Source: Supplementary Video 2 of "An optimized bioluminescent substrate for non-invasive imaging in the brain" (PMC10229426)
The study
The authors develop cephalofurimazine (CFz), a substrate for NanoLuc-based luciferases, and test it for imaging light from the brains of living mice through intact skin and skull.

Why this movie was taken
It tests a constitutive luciferase during sensory stimulation. An awake, head-fixed transgenic mouse expresses Antares (NanoLuc fused to two CyOFP1 fluorescent proteins) in VGAT+ (inhibitory GABAergic) neurons. Antares has no calcium-sensing module; its light needs substrate and oxygen, both delivered by blood. The head was shaved, with no surgery, and CFz was injected retro-orbitally. One hind foot was vibrated for 1 s, followed by 19 s of rest; 20 such cycles were averaged. Left: raw bioluminescence, grayscale. Right: pseudocolour of fractional change in light relative to the start of the trial, scale -0.3 (blue end) to +0.3 (red end), after correction for slow signal decay. 5 frames per second; printed clock -2.4 to 12.4 s, with zero presumably at vibration onset (not stated). No scale bar.

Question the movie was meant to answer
Does light from Antares in the brain change around a foot vibration, and if so when, where and in which direction?

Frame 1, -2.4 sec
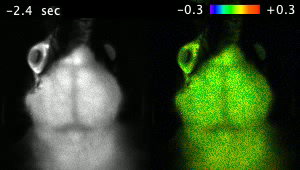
Inhibitory GABAergic neurons throughout this awake mouse's brain make Antares, which oxidises CFz using oxygen and passes the energy to CyOFP1, giving orange-red light that partly penetrates skull and skin. The glow outlines the two cerebral hemispheres, a bright area at the front consistent with the olfactory bulbs, and a more diffuse region behind, probably midbrain and cerebellum. The dark midline and transverse bands match the large venous sinuses, where haemoglobin probably absorbs outgoing light. One eye region is also bright; retinal VGAT+ cells or CfZ left by the retro-orbital injection could contribute.

Because Antares does not sense calcium, neuronal firing should not directly alter its output. In other work, sensory stimulation dilates local arterioles and raises blood flow. That could brighten Antares by delivering more substrate and oxygen, or dim it through greater haemoglobin absorption; head movement could also alter the signal. The vibration tests which effect, if any, dominates.

The brain is now at its pre-stimulus baseline, about 2.4 s before presumed onset. The fractional-change map lies near zero, with pixel-scale noise, a slightly higher reading toward the back, and no distinct cortical focus. Near-zero values are expected because this period serves as the reference; the strong raw glow shows that substrate and oxygen are reaching the neurons.

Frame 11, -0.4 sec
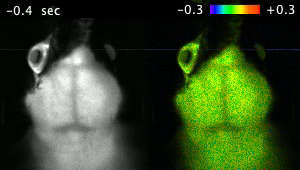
The brain is still before presumed vibration onset, yet Antares output from both hemispheres has crept up by about 1 to 2 percent. Most of this comes before about -1.2 s; light then stays level. The shift is broad and bilateral, with no focus in the hindlimb area. The slightly higher reading at the back has faded by less than 1 percent, so it was probably not a stable regional difference.

Because this rise precedes presumed onset, it cannot readily be a response to this vibration. Slow fluctuations in blood volume or flow could change CFz and oxygen delivery or haemoglobin absorption, and although averaging 20 trials should suppress random fluctuations, recovery from the preceding cycle or anticipation of the regular stimulus would survive it. Imperfect correction for substrate decay is equally possible, although a change confined to the cerebrum would not be expected from a uniform error. Any evoked change will need to exceed this drift or be more localised.

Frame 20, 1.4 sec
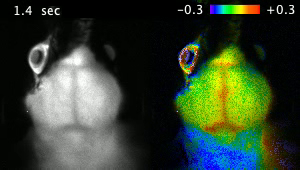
The mouse responds within about a second of presumed vibration onset, and Antares light changes in opposite directions in different places. The map stays near baseline through 0.6 s. By 0.8 s light rises over the outer arms of the transverse sinuses, then along the sagittal sinus and adjacent medial cortex, reaching roughly +0.1 to +0.15 by 1.4 s, while light behind the cerebrum falls further, to about -0.2. Lateral cortex changes little apart from a slight dimming along both front-lateral margins, and no one-sided hindlimb focus appears.

The rise follows the veins fairly symmetrically. The cerebrum does shift backward by about half a percent of its width, which probably dims its front margins, but so small a shift should change light over the sinuses by only a few percent. Increased flow may be making venous blood more oxygenated, or the sinuses may be holding less blood, so haemoglobin absorbs less of the orange-red light; greater CFz and oxygen delivery could add to the medial cortical rise.

Movement is clearly involved too: the eye shows tightly paired gains and losses, and the posterior region dims on one flank while brightening on the other. The animal probably blinked and shifted its neck or skin, so the posterior loss cannot be read as reduced Antares output, and scalp movement could contribute to the venous rise.

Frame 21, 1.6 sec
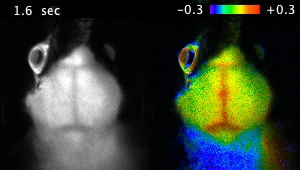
The brain's response is still building 0.6 s after the vibration should have ended, which suits blood: in awake mice, cortical blood volume reached a tenth of its peak only about 0.75 s after whisker stimulation began (PMC4517464). In this 0.2 s, Antares light rises further along the sagittal sinus and the transverse sinuses, now forming a nearly continuous T at about +0.1 to +0.17. One strong midline spot lies partway along the sagittal sinus, between the hemispheres, and another where the sinuses meet. The medial hindlimb areas could drain to the first, but it is not one-sided. Cortex beside the midline gains more modestly, and lateral cortex least, so fresher, more oxygenated venous blood absorbing less light remains plausible, with added CFz and oxygen delivery in the tissue.

Behind the cerebrum the loss deepens and spreads across both sides, but a midline wedge just behind the transverse sinuses is spared. Its V-shaped border probably follows the edge of the neck muscles, supporting muscle or skin movement there, though increased blood in those tissues could also absorb light.

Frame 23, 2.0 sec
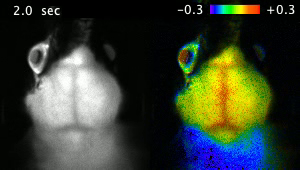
The cortical response now spreads from the venous sinuses into the tissue. Antares light rises across both hemispheres and the olfactory bulbs, to roughly +0.1 to +0.15 near the midline and +0.08 in the bulbs, while front-lateral cortex has only just risen above baseline. The midline hot spot blends into a broader band and the outer arms of the transverse sinuses weaken slightly, so tissue and sinus signals are partly separate. A broad tissue rise suits increased blood flow delivering CFz and oxygen to VGAT+ neurons; its bilateral spread suggests an arousal component, not only a hindlimb response.

This order weakens my earlier emphasis on fresher venous blood, because draining veins should normally follow the tissue. Reduced venous blood volume fits better: in other mice, the large veins draining to the sagittal sinus lose haemoglobin at the start of locomotion, before cortical blood rises (PMC11931294). Scalp movement may still explain some of the early sinus rise.

The paired eye-rim changes soften and the cerebrum's small displacement begins to reverse, suggesting that movement is settling. Yet the flank that had gained light now loses it, to about -0.15, and the loss behind the cerebrum is slightly deeper, so it may reflect a held neck posture or altered blood in muscle and skin.

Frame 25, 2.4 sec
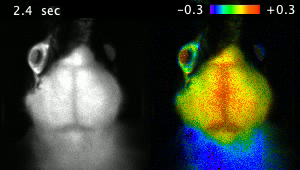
The cortical response is still climbing 1.4 s after the vibration should have ended, while the movement-prone region behind it barely changes. Antares light rises further over 0.4 s: the medial band widens to around +0.15, locally +0.2, and the olfactory bulbs brighten to about +0.1. Behind the cerebrum the deepest loss eases by only 0.01 to 0.02, and the flank away from the bright eye still sinks. Cortex thus moves faster than the posterior region, which hints at a separate, slower process in the brain without proving one. Timing and spread both suit increased blood flow, probably bringing more CFz and oxygen to VGAT+ neurons.

The gain reaches slightly further sideways in the hemisphere away from the bright eye. That could be a contralateral hindlimb contribution, but the difference is only 0.01 to 0.02 and grades smoothly into the midline, and the stimulated side is not stated. Lateral cortex still lags. The bulbs' involvement points to arousal or a systemic effect: in other mice, locomotion raises oxygen across cortex and in the olfactory bulb, partly through faster breathing (PMC6893036).

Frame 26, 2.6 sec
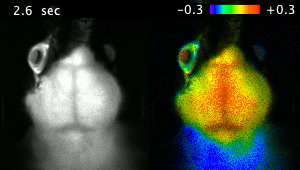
The cortical response keeps building 1.6 s after the vibration should have ended, with no sign of a plateau. Over this 0.2 s, Antares light rises slightly along the sagittal sinus and in the cortex on both sides, with the medial band at roughly +0.15 to +0.2. The hemisphere away from the bright eye still leads by only about 0.01 to 0.015, no more than before, so the possible contralateral hindlimb contribution stays very small beside the shared rise. A bilateral blood-flow increase, probably with arousal, fits better, raising CFz and oxygen supply to VGAT+ neurons; lateral cortex still gains least.

Behind the transverse sinuses, the midline wedge also brightens, and the surrounding loss eases, mostly at its inner edge. Cortex and posterior region are therefore both moving upward, so the recovery could be the neck relaxing or the same circulatory rise added to a held posture. A cortical rise that continues after the posterior region settles would separate them better.

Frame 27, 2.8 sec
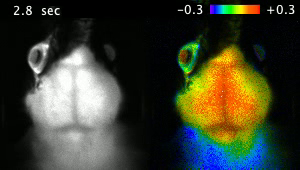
The cortical response is still growing 1.8 s after the vibration should have ended, and the tissue itself now carries most of it. Antares light rises across both hemispheres, to about +0.2 near the midline, and the raw glow is brighter too. The gain spreads sideways into mid-to-posterior cortex on both sides, at about +0.12 to +0.14, while the front-lateral and outermost cortex lag. That territory probably includes somatosensory and parietal areas, but its near symmetry still argues against a purely one-sided hindlimb response.

Dilating arterioles should add light-absorbing haemoglobin to the tissue. Because the cortex brightens instead, extra CFz and oxygen reaching VGAT+ neurons, perhaps with better-oxygenated blood, probably outweigh that absorption; these frames cannot separate the contributions.

Behind the transverse sinuses, the loss shrinks again and the midline wedge brightens. Both regions are therefore still moving upward, so neck relaxation and a shared circulatory rise remain unresolved.

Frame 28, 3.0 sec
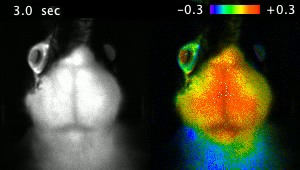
The cortical response is still growing 2 s after the vibration should have ended. Antares light rises on both sides of the midline and in mid-posterior cortex, while front-lateral cortex gains less. The highest changes straddle the sagittal sinus about midway along the cerebrum, at about +0.25. A few scattered points there read above the scale, but their neighbours do not, so they are probably noise on a regional gain that is still below +0.3.

A gain this large, without a calcium sensor, is plausible if Antares is working below saturation: blood flow that brings more CFz or oxygen would then raise its turnover. The medial peak could include hindlimb cortex, blurred across the midline by scatter in skull and skin, but gains extending well into both hemispheres still require a broader response, perhaps arousal.

Behind the cerebrum, the loss eases further, most on the side away from the bright eye, where it is now about -0.1, and least in a patch of about -0.2 on the flank beside the bright eye. That uneven recovery suits neck muscle or skin relaxing, with a shared circulatory rise still possible.

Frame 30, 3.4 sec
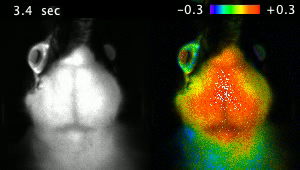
The cortical response is still climbing 2.4 s after the vibration should have ended, and its strongest part is growing forward. Antares light in medial cortex averages about +0.24, and the hottest patch nears +0.28. Points reading above +0.3 now extend from mid-cerebrum into medial frontal cortex on both sides, but they remain a minority, so the regional gain probably stays just below the top of the scale. This territory probably includes medial motor areas as well as hindlimb cortex, which suits blood flow raised by arousal or movement together with sensation. Front-lateral cortex still gains least; the overlying temporal muscle could be diluting its signal.

A few points over the transverse sinuses also exceed the scale. Better-oxygenated blood draining from the tissue could contribute, although fractional changes are noisier where the glow is dim.

Behind the cerebrum, most of the remaining loss shrinks to between -0.1 and zero, faster than lateral cortex rises. A uniform circulatory rise would not explain that difference, so neck relaxation probably contributes.

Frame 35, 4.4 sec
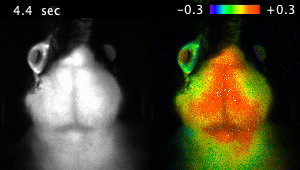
The cortical response peaks near 3.8 s, about 2.8 s after the vibration should have ended, then begins to fall. Antares light averages about +0.25 in medial cortex at the peak, nearing +0.3 in the hottest patch and flaring nearly symmetrically to both sides at mid-cerebrum; by 4.4 s it is about +0.2, with only scattered points above the scale. Front-lateral cortex, which gained least, drops nearly to baseline first. This delayed rise and prompt decline suit a blood-flow response. If flow drives it, extra CFz and oxygen do not linger, perhaps because tissue uses or clears them quickly.

Behind the cerebrum, most of the remaining loss is gone by 3.8 s, while cortex is still near its peak, and light then edges just above baseline as cortex dims. The last opposite movement is small, so it separates the two regions only modestly. The early pairing of a deep posterior loss with a cortical rise is stronger evidence against one shared cause, and neck relaxation still fits the posterior recovery.

A few above-scale points persist over the transverse sinuses as cortex fades, but average light there falls at the same time, so delayed drainage of better-oxygenated blood is only weakly supported.

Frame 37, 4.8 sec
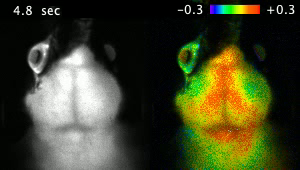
The cortical response is now falling quickly, and front-lateral cortex has dropped below baseline. Over 0.4 s, Antares light declines across both hemispheres and the olfactory bulbs, leaving a narrower medial frontal band and two wings beside the midline at mid-cerebrum, still near +0.15. These wings could include hindlimb cortex on both sides, but this region also peaked highest, so it may simply take longest to fade.

The front-lateral dip is paired and deepens steadily, still only about -0.03 on average and about -0.1 toward the lateral margins. Flow there may have fallen below its starting level, reducing CFz and oxygen supply, or lingering blood may be absorbing more light than delivery adds. Changed blood content in the overlying temporal muscle is another possibility.

The posterior sagittal sinus now reads no higher than the tissue beside it, while the transverse sinuses and midline wedge stay at about +0.15. That does not support delayed drainage, since the sagittal sinus feeds the transverse sinuses; local blood volume or tissue movement could sustain the posterior signal.

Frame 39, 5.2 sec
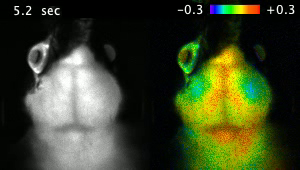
The cortical response is now fading everywhere at once. Over 0.4 s Antares light falls by roughly 0.05 in the medial band and by 0.05 to 0.1 in the front-lateral cortex. The medial band stays positive, at about +0.1, while the front-lateral dips deepen to about -0.15 at their lowest and become rounded, paired patches. Losses of similar order from different starting levels suggest a shared retreat of blood flow, and with it CFz and oxygen supply, on top of a local difference that keeps front-lateral light lower.

That local difference could be reduced flow: in other work, arterioles constrict around activated sensory cortex, which would suit dips flanking the medial response. Blood or tension in the temporal muscles would also give symmetric patches, so the dips need not mean that VGAT+ neurons there receive less substrate.

The transverse sinuses and midline wedge dim too, losing their above-scale points. They began to fall together with the sagittal sinus but are falling more slowly. Delayed venous drainage could slow them, but slower recovery of local blood volume or tissue position would look the same.

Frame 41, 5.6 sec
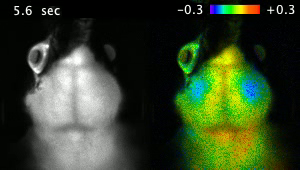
The cortical response has nearly ended medially, while front-lateral cortex sinks further below its starting level. Over 0.4 s, Antares light beside the midline falls to roughly +0.1 or less and mid-posterior cortex returns close to baseline, so the extra CfZ and oxygen supply has probably largely gone. The front-lateral dips deepen and widen to about -0.15 to -0.2. The patch away from the bright eye is now clearly deeper, so "symmetric" was too strong for this pair.

The dips keep growing as the medial response disappears, which makes constriction around still-active cortex less convincing on its own. A post-stimulus undershoot of flow, or blood volume that stays high and absorbs light, fits this timing better. Temporal-muscle changes remain possible, and unequal tension could explain the asymmetry.

Light over the anterior sagittal sinus and the transverse sinuses now outlasts that of adjacent cortex, modestly supporting delayed drainage. The posterior sagittal sinus does not share this, so the venous account is incomplete.

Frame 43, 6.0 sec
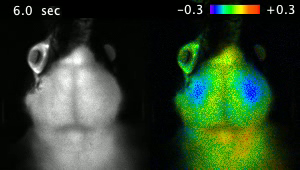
The brain is moving from fading response to undershoot, now in more than one place. Over 0.4 s, Antares light beside the midline falls to around baseline or just below, while the olfactory bulbs keep a small gain. The front-lateral dips deepen to roughly -0.2 or slightly below and widen toward the midline. The dip away from the bright eye is still deeper, but its partner is deepening too.

Mid-posterior cortex on both sides, with the posterior sagittal sinus between, also slips below its starting level, to about -0.05. Temporal muscle should not cover this medial posterior region, so it cannot easily explain this second decline. A general undershoot, with flow and CFz or oxygen supply falling below baseline, gains some support; darker, less oxygenated venous blood absorbing more light could also contribute at the sinus. The front-lateral dips remain so much deeper that a local muscle or vascular effect there is still likely.

The transverse sinuses and midline wedge fade further but stay positive. Since the sagittal sinus feeding them is already low, simple venous drainage still fits poorly.

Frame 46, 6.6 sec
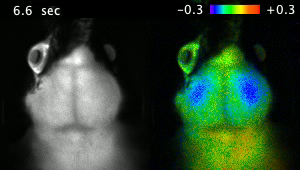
The brain has moved into a broad undershoot. Over 0.6 s, Antares light falls across both hemispheres: medial cortex slips to about -0.08, and mid-posterior cortex reaches about -0.1, slightly lower beside the posterior sagittal sinus in the hemisphere away from the bright eye. The front-lateral dips deepen only a little, to roughly -0.2 to -0.23 at their lowest, but spread inward and backward until they merge with this wider loss.

Temporal muscle should not cover the posterior midline cortex, so muscle alone cannot explain the decline. Flow falling below baseline, and CFz and oxygen supply to VGAT+ neurons with it, now fits better, although blood volume that stays high and absorbs light would look similar.

The region behind the cerebrum stays close to baseline, with a gain of only a few percent in the wedge and on the side away from the bright eye, so the undershoot is not a uniform loss of substrate or a decay-correction error. It is probably strongest in the cerebrum, unless neck posture is masking a similar fall behind it. The olfactory bulbs lose their small gain and return to baseline.

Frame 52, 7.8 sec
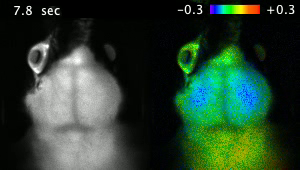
The undershoot is evening out across the cerebrum: its front-lateral core passes its low point as medial and mid-posterior cortex are still sinking. The front-lateral dips are deepest near 6.6 to 7.0 s, then ease to about -0.15 to -0.18, with softer borders. Antares light beside the midline meanwhile falls to about -0.13, and mid-posterior cortex to about -0.14, so the three regions now differ little. Front-lateral cortex also fell first, so the regions may follow similar time courses with a lag. Equally, a local vascular or temporal-muscle effect could be fading over a slower, general fall in flow and CFz or oxygen supply.

The anterior sagittal sinus, which had stayed closer to baseline, has now sunk almost to the level of the cortex beside it. Because it fell late, darker blood in that sinus is unlikely to have caused the wider loss.

The olfactory bulbs now fall below their starting level too, to about -0.06, while the region behind the cerebrum stays within 1 or 2 percent of baseline. The decline is therefore shared across the forebrain but not by the posterior region, where neck posture may contribute.

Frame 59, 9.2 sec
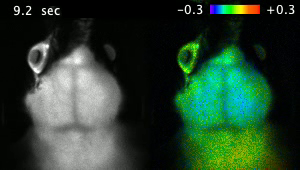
Lateral cortex is recovering from its undershoot, leaving a shallow, nearly uniform deficit across the cerebrum. Over 1.4 s, the front-lateral dips rise steadily to about -0.1. The one beside the bright eye blends into its surroundings first, while a weak low of about -0.15 remains in the other hemisphere, centred a little farther back. Medial and mid-posterior cortex hold near -0.13 to -0.14, apparently at their own low point, without sinking to the depth the front-lateral cortex reached. A lag between regions still fits the order, but the unequal depths favour an added local component, vascular or temporal-muscle, that is now ending over a broader undershoot.

The olfactory bulbs sink further, to about -0.1, so they trail the cortex. They lie beyond temporal muscle, so flow, and with it CFz and oxygen supply, is probably still modestly low across the forebrain, although lingering blood absorption could look the same. Light behind the cerebrum stays at baseline within about 1 percent, so a uniform decay-correction error remains unlikely.

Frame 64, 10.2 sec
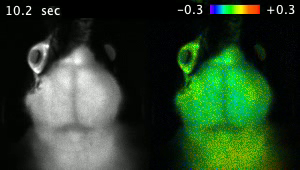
The cerebrum is now leaving its undershoot, with lateral cortex leading. Over one second Antares light climbs steadily in lateral cortex on both sides, from about -0.1 to between -0.03 and -0.05, close to where the front-lateral dips were. Tissue beside the midline rises more slowly, from about -0.13 to -0.09, and the olfactory bulbs reach about -0.07. Flow, and with it CFz and oxygen supply to VGAT+ neurons, is probably returning toward normal across the forebrain, but nowhere in the cerebrum has it clearly passed its starting level; clearance of excess absorbing blood would look similar.

Lateral cortex dipped first and now recovers first, followed by medial cortex and then the bulbs, which strengthens the idea of a shared time course with a regional lag, although unequal depths still suggest a local component. Light behind the cerebrum stays at baseline, arguing against a uniform correction error.

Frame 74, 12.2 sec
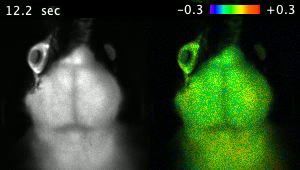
The cerebrum climbs almost fully out of its undershoot without a clear rebound. Antares light changes little between about 10.4 and 11.0 s, then rises across both hemispheres. Lateral cortex reaches its starting level, within 1 or 2 percent, while medial cortex remains about 3 to 4 percent low, so CFz and oxygen supply there has probably nearly normalised. Mid-lateral cortex away from the bright eye stands out as a soft focus only because its surroundings are lower; it sits at baseline, not above it.

No new vibration is due, so this is probably the end of the same slow response: a peak near 3.8 s, a trough between about 7 s laterally and 9 s medially, and a return. Lateral cortex away from the bright eye had the deeper dip and has recovered at least as far as its partner, so the two sides now differ little.

The region behind the cerebrum is at baseline, again suggesting the rise is not a uniform correction error. Antares light thus changes in both directions around stimulation without calcium sensing, so blood supply, absorption and movement must be considered when reading calcium-sensitive reporters.

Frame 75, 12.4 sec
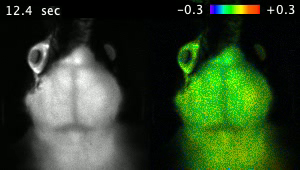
The cerebrum did not visibly change over this last 0.2 s; differences from the previous frame are no larger than noise. Antares light stays about 3 to 4 percent below its starting level beside the midline, while lateral cortex is at baseline. The soft mid-lateral focus away from the bright eye persists as a slight contrast with its surroundings, so it is not single-frame noise, but it marks earlier or fuller recovery and not a gain. Blood flow, and with it CFz and oxygen supply to VGAT+ neurons, is probably close to normal laterally and still returning medially.

The movie stops before medial recovery is complete. About 5 s of each 20 s cycle is not shown. If the slow recovery continues through that gap, it could contribute to the small rise before vibration onset, since averaging would preserve such carry-over.

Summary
Inhibitory neurons make Antares, which oxidises CFz with oxygen. Its detected light depends on supply by blood, absorption by haemoglobin, and movement of overlying tissue, but not directly on calcium. From -2.4 to 0.6 s, the brain stayed near baseline apart from an early rise of 1 to 2 percent. Light then increased from 0.8 s over the venous sinuses and medial cortex, spread across both hemispheres and the olfactory bulbs by 2.0 s, and peaked near 3.8 s at about +0.25 in medial cortex, with only scattered points above +0.3. Meanwhile the region behind the cerebrum dimmed to about -0.2 or lower, then recovered by about 3.8 to 4.4 s, probably through neck movement. Cortex faded quickly after its peak. Paired front-lateral dips reached about -0.2 to -0.23 near 7 s; medial cortex followed, with a shallower low of about -0.14 near 9 s, and the bulbs followed last. Light returned to baseline laterally and to within about 4 percent medially by 12.4 s, without a clear rebound. The delayed rise and undershoot suit changing blood flow altering CFz and oxygen supply, but neither flow nor oxygen was measured.

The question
Yes: in this averaged recording, Antares light changes around the vibration, in both directions. Cerebral light rises from 0.8 s, mostly medially and on both sides (2.4 s frame), peaks near 3.8 s and is still high at 4.4 s. It then falls below baseline, deepest in front-lateral cortex (6.6 s), and is nearly recovered at 12.4 s. Behind the cerebrum, light falls early (2.4 s) and later recovers. The movie therefore answers when, where and in which direction clearly, but the cause only partly. Onset at zero is presumed, though in the companion recording of a mouse with the calcium-sensitive CaMBI110, a fast rise begins by 0.2 to 0.4 s on the same clock, which supports it. That recording also shows a slow rise near 3 to 4 s, the paired front-lateral dips and the undershoot, so these are not peculiar to this animal; the posterior loss does not recur. There are no unstimulated trials, and movement overlaps the early response. No distinct one-sided hindlimb focus appears.

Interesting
1. Front-lateral cortex gains least, then dips first and most. This could be local vasoconstriction, lingering absorbing blood, or temporal-muscle movement. In other mice, frontal cortex loses blood flow during locomotion while somatosensory limb areas gain blood volume (PMC6893036), so regional opposites are plausible, though those dips may not lie in the same area. I am confident of the pattern, which the companion recording repeats, but unsure of the cause. Laser speckle and haemoglobin imaging with muscle recordings, then repeating after muscle relaxation in ventilated mice, would help separate these.

2. The bright eye's centre gains light while its rim loses it at 2.4 and 4.4 s; by 6.6 s both are slightly below baseline. A dilating pupil releasing more retinal light would suit arousal, but a held squint or eye rotation could also contribute. My confidence is low. Simultaneous infrared pupil video and a topical pupil-fixing drug would test it.

3. The cerebral rise is bilateral and reaches the olfactory bulbs, suggesting arousal or a systemic effect beyond hindlimb sensation. Faster breathing is one candidate, since it raises oxygen across cortex and in the olfactory bulb in running mice (PMC6893036). The sinuses brighten before the tissue, which may reflect early emptying of large veins, as seen at locomotion onset in other mice (PMC11931294). My confidence is moderate. Vibrating each foot separately, adding sham trials, and recording breathing, heart rate, blood pressure and movement would test this; light anaesthesia could help separate arousal, though it also alters blood flow.

